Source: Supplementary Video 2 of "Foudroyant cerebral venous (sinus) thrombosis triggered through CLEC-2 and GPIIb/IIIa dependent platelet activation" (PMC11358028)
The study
The authors inject mice intravenously with different forms of INU1, an antibody against the platelet receptor CLEC-2 (whole IgG, divalent F(ab)2 or monovalent fab), and examine the effects on platelets, brain vessels and behaviour.

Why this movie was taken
It is the INU1-fab (0.5 µg per g body weight) recording; companion movies show vehicle and INU1-IgG. An anaesthetised mouse is filmed by confocal microscopy (10x objective) through a cranial window over the superior sagittal sinus. Green: platelets (labelled anti-GPIX antibody derivative). Magenta: endothelial lining (anti-CD105) and vessel lumen (fluorescent albumin), in the same colour. Single panel. Scale bar 100 µm. The printed clock (min:s) runs from 00:00 to 54:10. The methods say treatment was given after 5 min of imaging without stopping acquisition; whether clock zero is the start of imaging or the injection is not stated. The frame interval is not stated.

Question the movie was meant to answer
Does the platelet signal or the blood flow in and around the sinus change after INU1-fab, and if so when, where and how?

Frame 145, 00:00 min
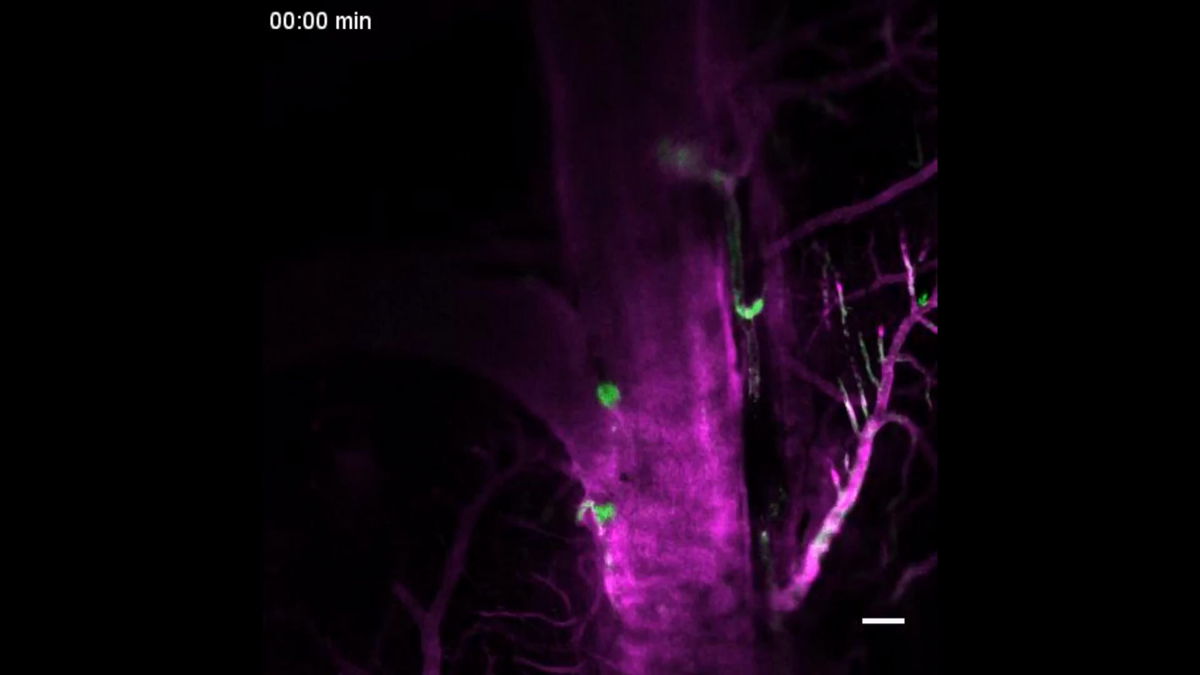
The superior sagittal sinus is the large midline vein that collects blood from cortical and bridging veins and drains it from the brain. Its endothelium normally keeps platelets quiescent, and they pass singly, usually too fast to resolve at this scale. Platelets carry CLEC-2, which in other work signals through Syk when clustered, classically by podoplanin. Divalent INU1 could crosslink receptors; a monovalent fab cannot pair two by itself. The experiment therefore asks whether simply occupying CLEC-2 leaves platelets quiet or disturbs them and the venous flow.

At clock zero, the sinus lumen contains albumin along its length and shows no large filling defect, so it appears broadly open, although one still frame cannot show flow speed or direction. Its uneven brightness probably reflects depth and tilt in the optical section. Platelets are already concentrated at a few sites: a compact rounded cluster in the sinus near the mouth of a broad side vein, another at the wall nearby, a cup-shaped deposit in a narrow vessel beside the sinus and a fainter patch farther along. Fine branches joining a bright side vein also carry platelet streaks. These are probably small aggregates or slowed platelets, perhaps from window surgery; they form the baseline, not a demonstrated drug effect.

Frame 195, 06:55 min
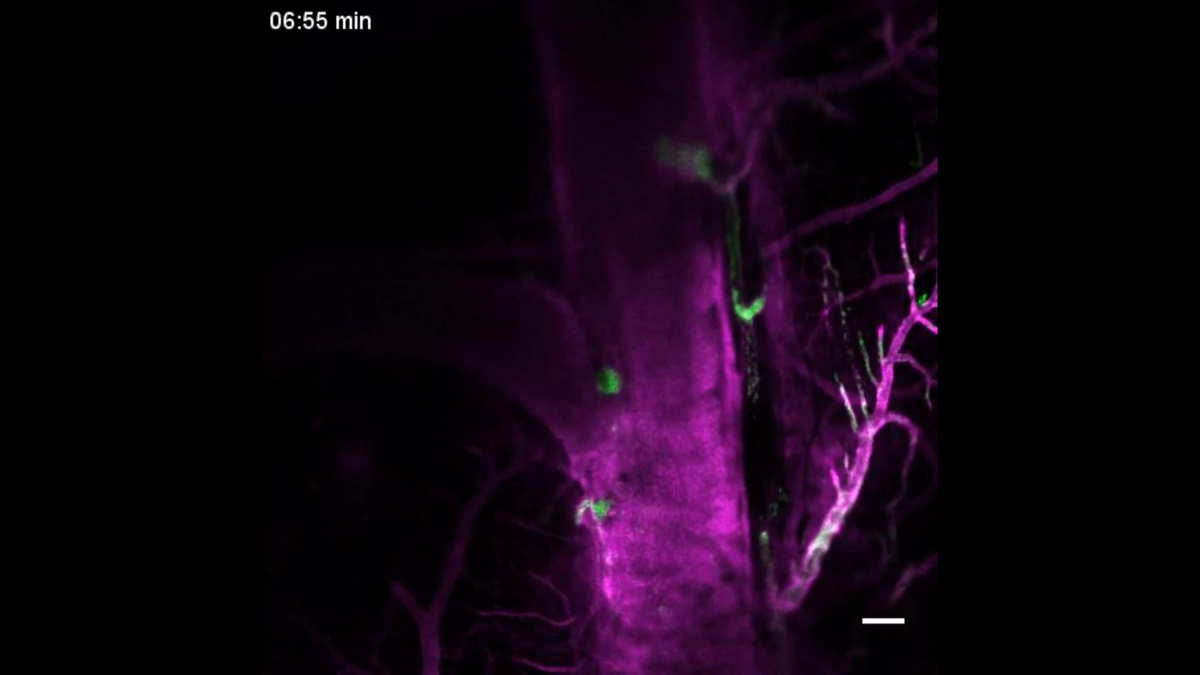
Platelets stay quiet across most of the system: no new clusters appear on the sinus endothelium, and albumin still fills the lumen without a new large defect. The recording's title card gives the clock as time after injection, so nearly seven minutes of fab exposure have produced no sinus-wide effect.

The existing aggregates do rearrange. From roughly 03:30, the rounded cluster near the side-vein mouth creeps about 25 µm along the sinus, away from the vein, and loses about a third of its platelet signal, while the cup-shaped deposit keeps its place and brightness. Vessels outside the sinus stay still, so neither tissue drift nor bleaching explains this. The creep is far slower than venous blood normally moves, so the cluster is probably tethered and slides, stretches or partly remodels under flow, while shedding platelets or sinking out of the optical section.

Farther along, platelets leave the neck of the small tributary by 06:55, and a brighter knot sits just inside the sinus, perhaps a plug pushed out of the tributary. The persistent streaks in the side branches suggest continued slow local platelet transit or adhesion, with no clear buildup. The bright side vein has already lost about a fifth of its albumin signal, before any new deposition.

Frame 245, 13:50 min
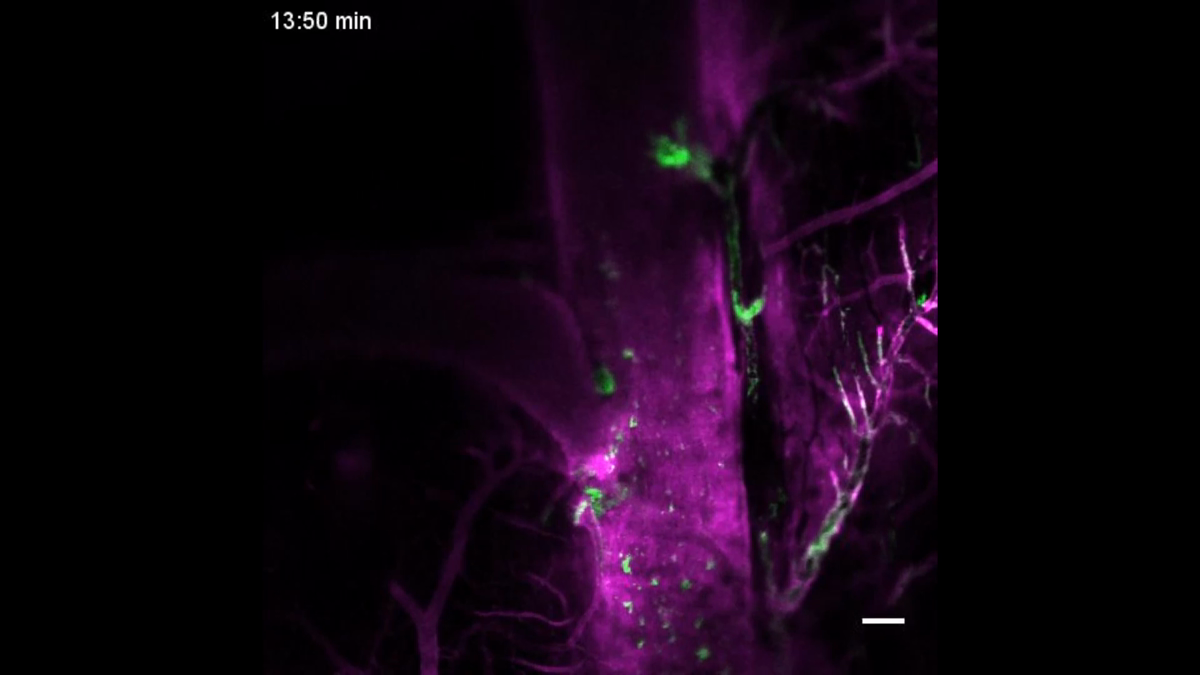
Platelets are now sticking to the sinus. From about 10:25, ten minutes after fab injection, small clusters form near the wall below the broad side vein. One just past the existing wall deposit holds its position through 13:50 while it brightens and enlarges, which means it is adherent and recruiting. By 13:50 many scattered clusters dot this stretch, with a few beyond the side-vein mouth. If fab is the cause, it acts after a delay and without pairing receptors by itself. In other work INU1-fab does not activate platelets in vitro, and its developers speculate that it alters CLEC-2 so that the receptor meets an unidentified ligand in cerebral veins (PMC10907225). Surgical activation cannot be excluded from this recording alone.

The tributary-mouth knot brightens and spreads from 11:30, which favours platelet recruitment over my earlier expelled-plug idea. Its feeding tributary and the bright side vein have by now lost more than half their albumin signal. That decline began before platelets adhered, so the new deposits did not start it; stasis with red-cell packing or unreplenished bleached dye is likelier. The sinus itself still contains albumin, so it is not visibly blocked. The older rounded cluster keeps fading, to about a third of its starting signal, so recruitment is selective.

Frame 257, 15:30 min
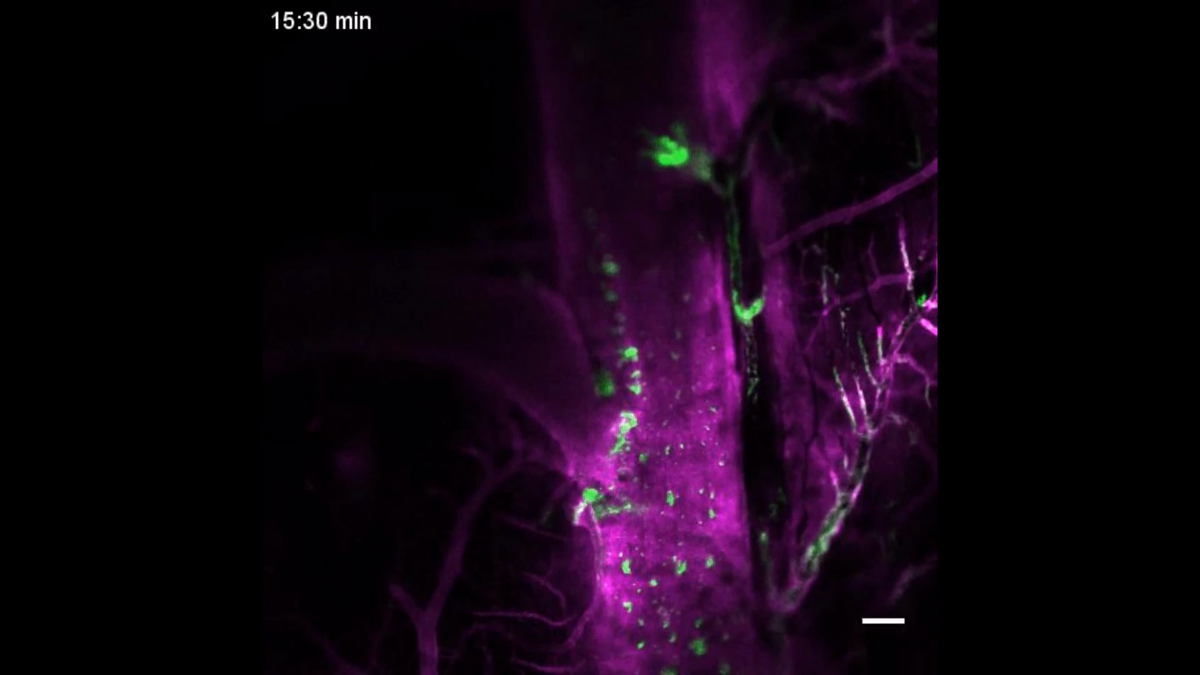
Adherent platelets are now recruiting more platelets, so the scattered sites from the last note are growing into thrombi. Many clusters in the sinus beyond the side-vein mouth keep their positions while brightening and enlarging, with a few new ones, which rules out passing emboli for these sites. Soluble signals such as ADP and thromboxane, known to recruit platelets elsewhere, probably help.

Growth is strongest at the side-vein confluence. A broken string of deposits thickens into a nearly continuous strand at the mouth, and separate clusters extend it along the sinus past the older rounded cluster. Merging streams may create slow or recirculating flow there that favours capture, though a shared wall contour could also align them. The wall deposit stretches a strand into the lumen, while a bright albumin patch beside it fades, perhaps as local flow rearranges.

The rounded cluster dims slightly, and the tributary knot and bright side vein barely change. Albumin still fills most of the sinus, so this is mural deposition without visible occlusion.

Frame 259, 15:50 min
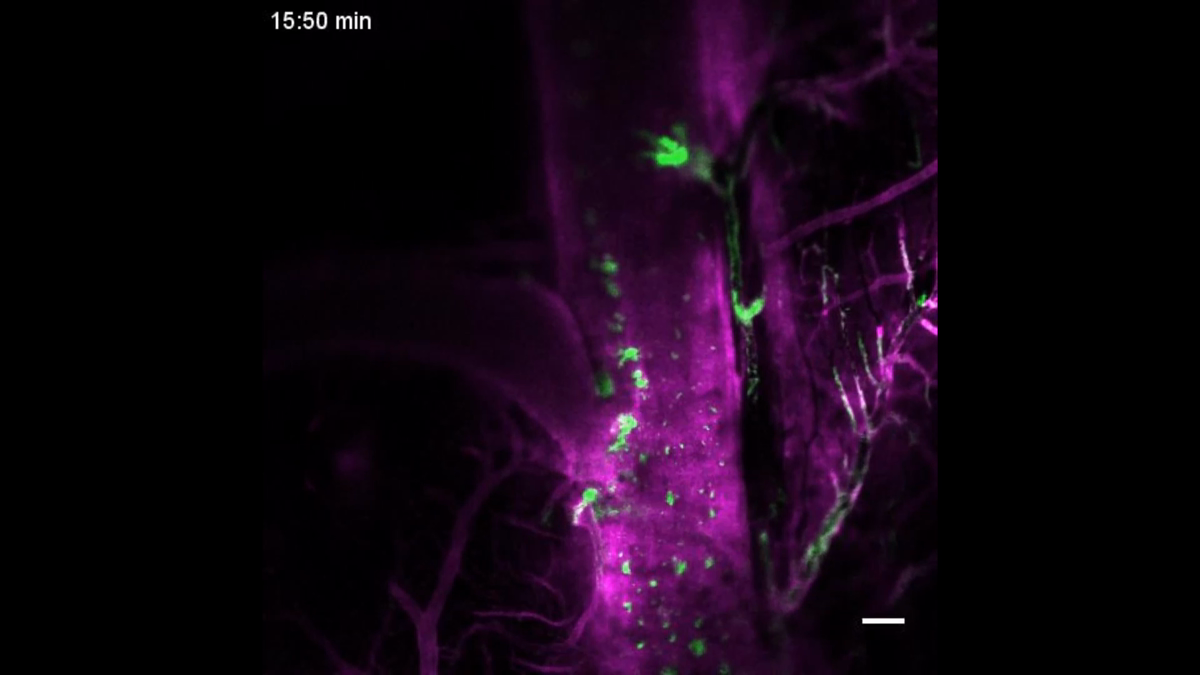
The thrombi may differ in how firmly they hold their platelets. The wall deposit beside the side-vein mouth loses most of the strand it had sent into the sinus: the strand breaks up within 10 s and is only a faint trace by 15:50, while the compact base stays put. Its platelets could have been loosely linked and shed, as in the unstable outer layers of thrombi studied elsewhere. However, deposits and vessels outside the sinus brighten together by about a tenth in the same step, so a small shift of the optical section may have hidden part of the strand. No departing embolus is visible, so I cannot tell which. My last note should therefore not be read as lasting growth at that site.

Along the confluence line, platelet masses look more consolidated. Two neighbouring clusters become one lobed mass, the next one farther along spreads short projections, and the thick strand at the mouth becomes more compact. Contraction, flow-driven sliding or new recruitment could each contribute, as could the shifted section.

Across the rest of the sinus, the scattered clusters hold position with little growth, consistent with firm adhesion. Albumin still fills the lumen around them, so the sinus remains visibly unoccluded.

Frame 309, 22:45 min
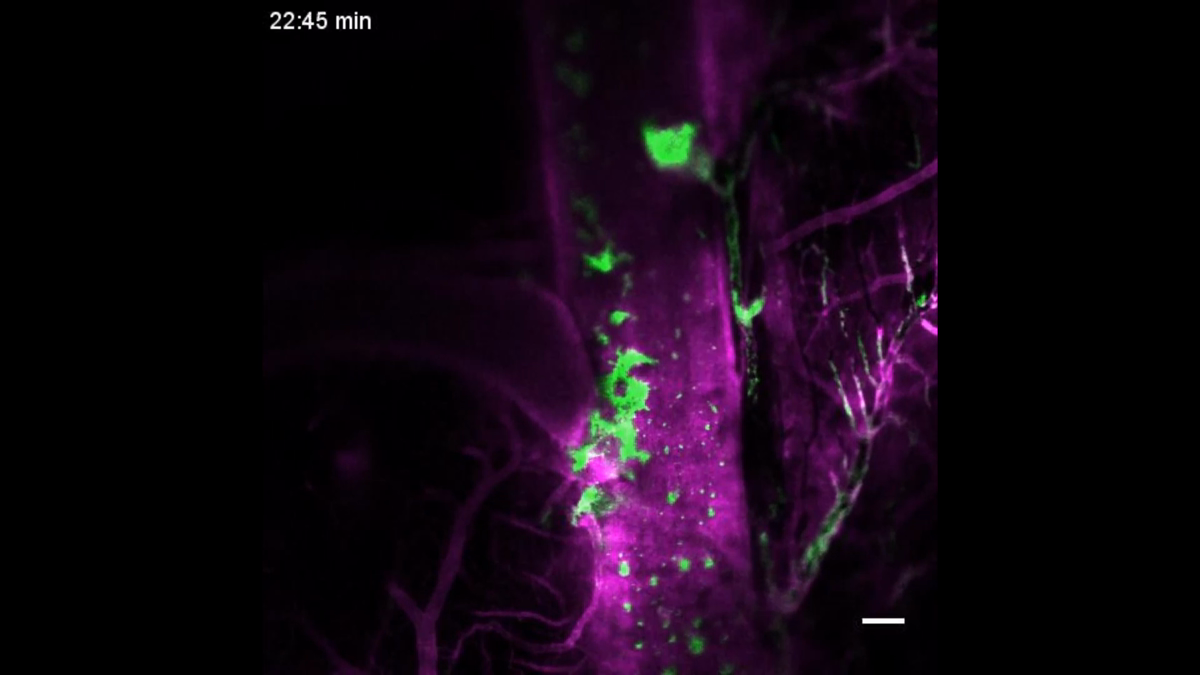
Thrombus growth is now concentrating at the venous inlets. At the broad side-vein confluence, platelet clusters first widen and send out projections, then bridge their gaps. By 22:45 most have fused into an irregular thrombus roughly 300 µm long. Platelets are clearly being added, since the mass expands greatly; contraction alone would shrink it. Activated αIIbβ3 linking platelets through fibrinogen, as in other thrombi, is the likely glue. The older rounded cluster had already faded steadily, to little more than haze by about 20:00, before the thrombus covered its site; it therefore seems to have shed platelets or left the optical section rather than seeded this growth. A bright albumin pocket beside the vein mouth may be slow plasma sheltered by the thrombus.

At the tributary mouth, the knot stays finger-like until about 19:15, then fills into a dense block by 22:45. Fainter, probably out-of-focus clusters also appear farther along the sinus.

Most scattered wall clusters now enlarge only slightly, so the earlier widespread growth was not sustained. Reduced local flow may retain agonists at the inlets. Albumin still outlines a broad sinus lumen: the thrombus narrows it without visibly closing it.

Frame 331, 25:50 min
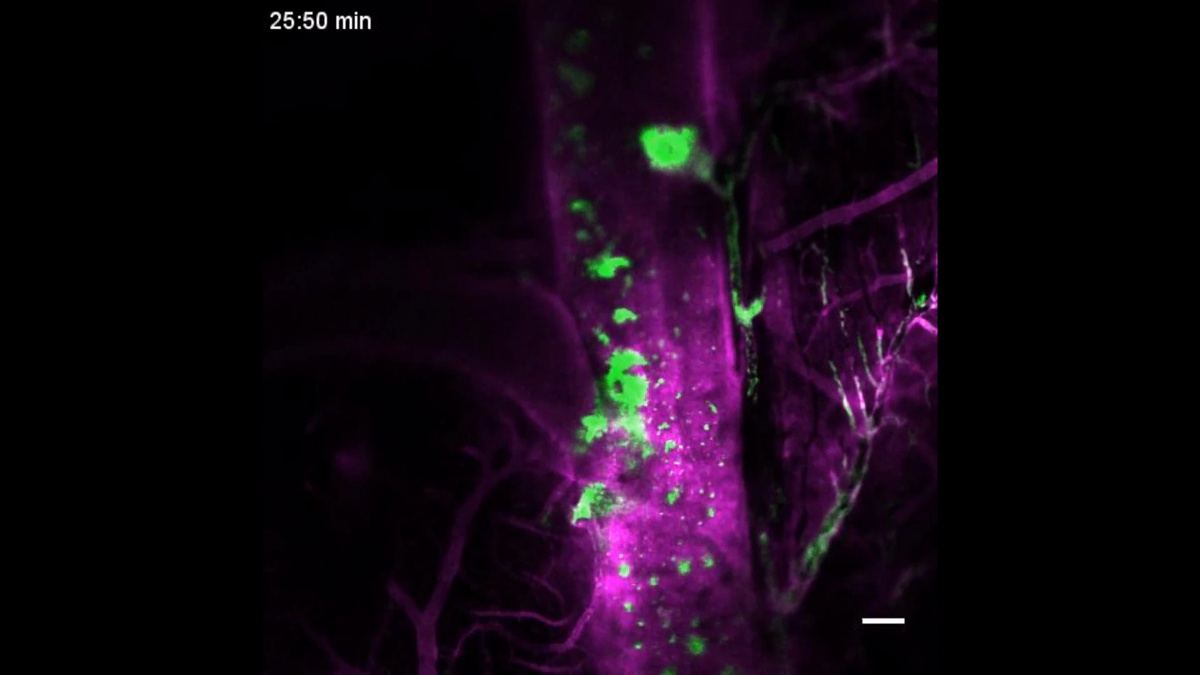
The confluence thrombus is now partly coming apart, so the fusion in my last note was not stable along its whole length. Between 23:20 and 23:45 it loses the arm curving around the side-vein mouth, and the bright albumin pocket it enclosed disappears with it. That timing supports the idea that the arm sheltered slow plasma, which was then washed away. The arm's platelets were probably loosely packed and pulled off by flow, but no embolus is seen leaving, so folding out of the optical section remains possible.

The remaining thrombus diverges: its dense core away from the side vein holds and fills in, while the end nearest the vein becomes fainter and frayed. From about 24:15, small platelet clusters appear beside it in the sinus and persist, either newly recruited or recaptured fragments. Clusters farther along also sharpen, perhaps partly through a focus shift. The tributary-mouth plug becomes rounder without much growth. Albumin still fills the sinus, even brighter beside the thrombus, so there is no visible occlusion.

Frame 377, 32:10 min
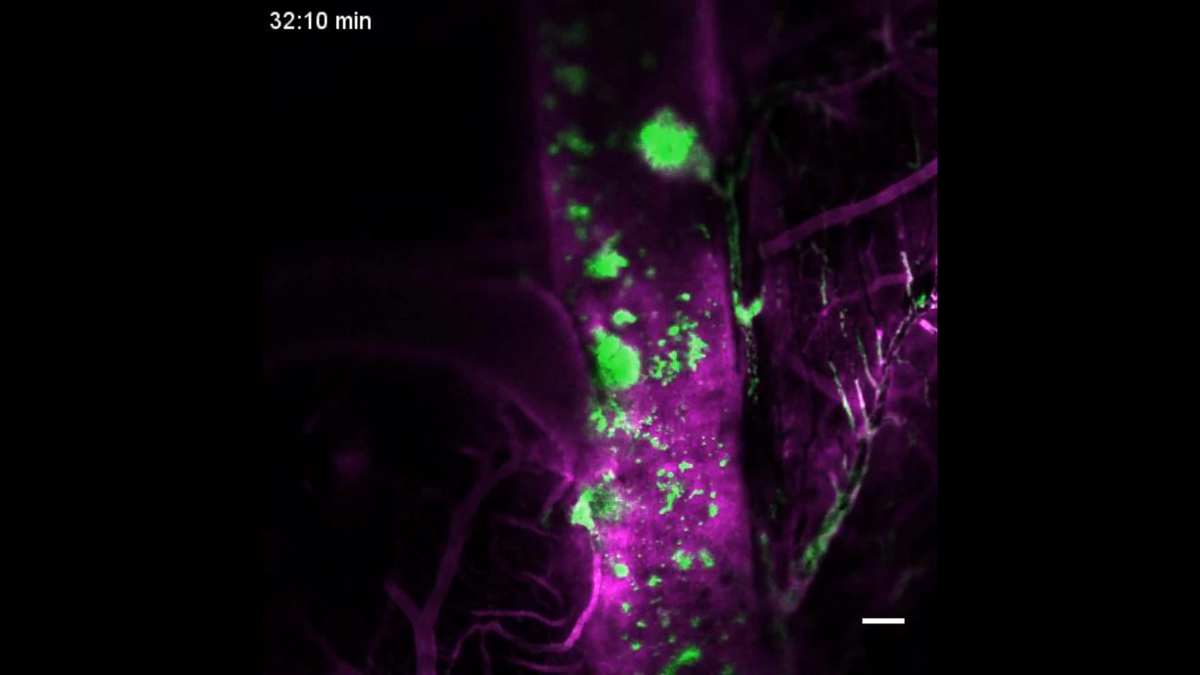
Platelet deposition is now spreading across the sinus, and flow is dragging linked platelets away from the side vein. Small clusters multiply beside the confluence thrombus; several hold position from about 29:00, so they are adherent. Some merge into a string around 30:05. From 30:50 that string slides along the sinus away from the vein, about 85 µm by 32:05, then roughly 90 µm more within the last 10 s, where it loosens beside the dense core. The group is therefore the same platelets moved, not a fresh deposit.

The core closes its notch and becomes a smooth oval of similar area, probably through infilling and actomyosin contraction. Its edge facing the vein also retreats about 30 µm in the string's direction, so drag may be moving it and its anchorage looks weak. The frayed mass near the vein sends out projections, then breaks into fragments. The tributary plug, little changed before, enlarges by roughly 30% with a fuzzy rim, consistent with fresh, loosely held platelets.

Albumin brightens strongly around the thrombus, peaking near 29:00, then falls back; by 31:05 it brightens in a small vein joining near the wall deposit. Altered streaming or plasma-rich, red-cell-poor slow flow could explain this. The sinus is not visibly occluded.

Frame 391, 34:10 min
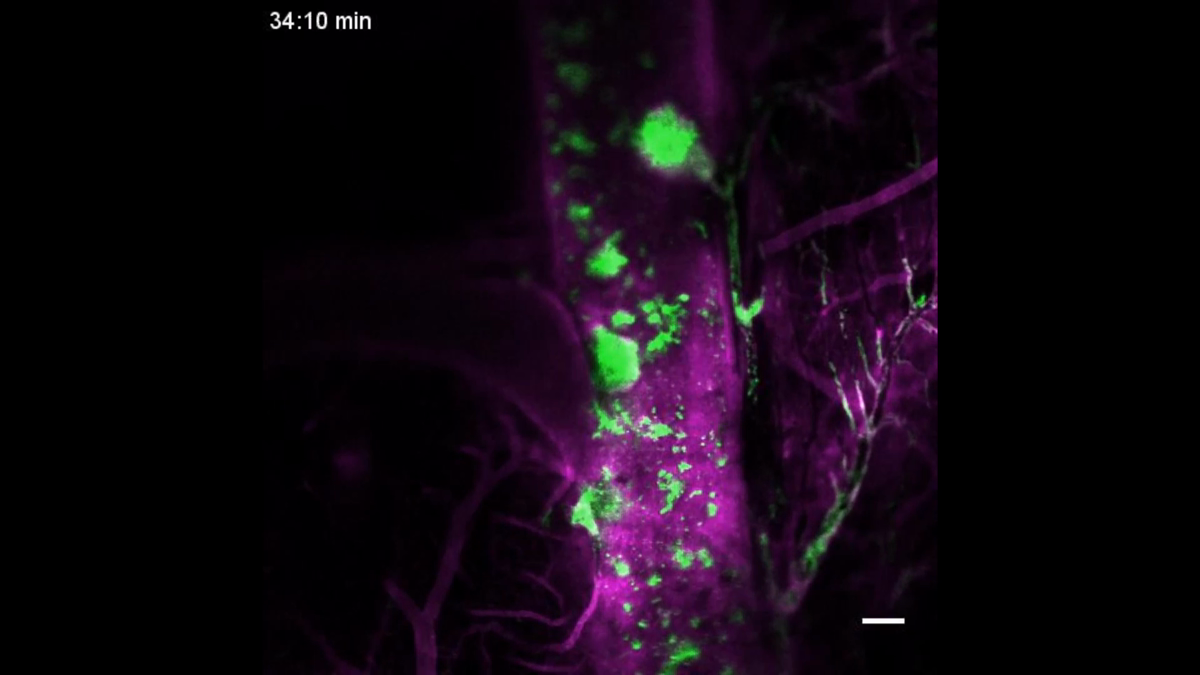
The platelets loosely gathered beside the dense core are now behaving as one linked aggregate. Between 32:10 and 34:10 the group creeps roughly 60 µm along the sinus, drawing nearer the core, and its separate pieces join into a compact, branched mass. Scattered clusters nearby stay put, so this is not tissue drift. Flow probably drags the weakly anchored group while platelet contraction pulls it together, continuing the slide of the previous minutes at a slower pace.

The frayed mass near the side vein breaks into specks by 32:55, then gathers into a brighter, coarser band from 33:10. Fragmentation there is therefore partly reversible, through recapture, new recruitment or both. The core and tributary plug change little.

Albumin dims from about 33:10 in the small vein beside the wall deposit and in the adjoining sinus patch, while a brighter stream forms along the opposite sinus wall. Venous streams are probably being rerouted or refilled with red cells; the sinus itself is still not visibly closed.

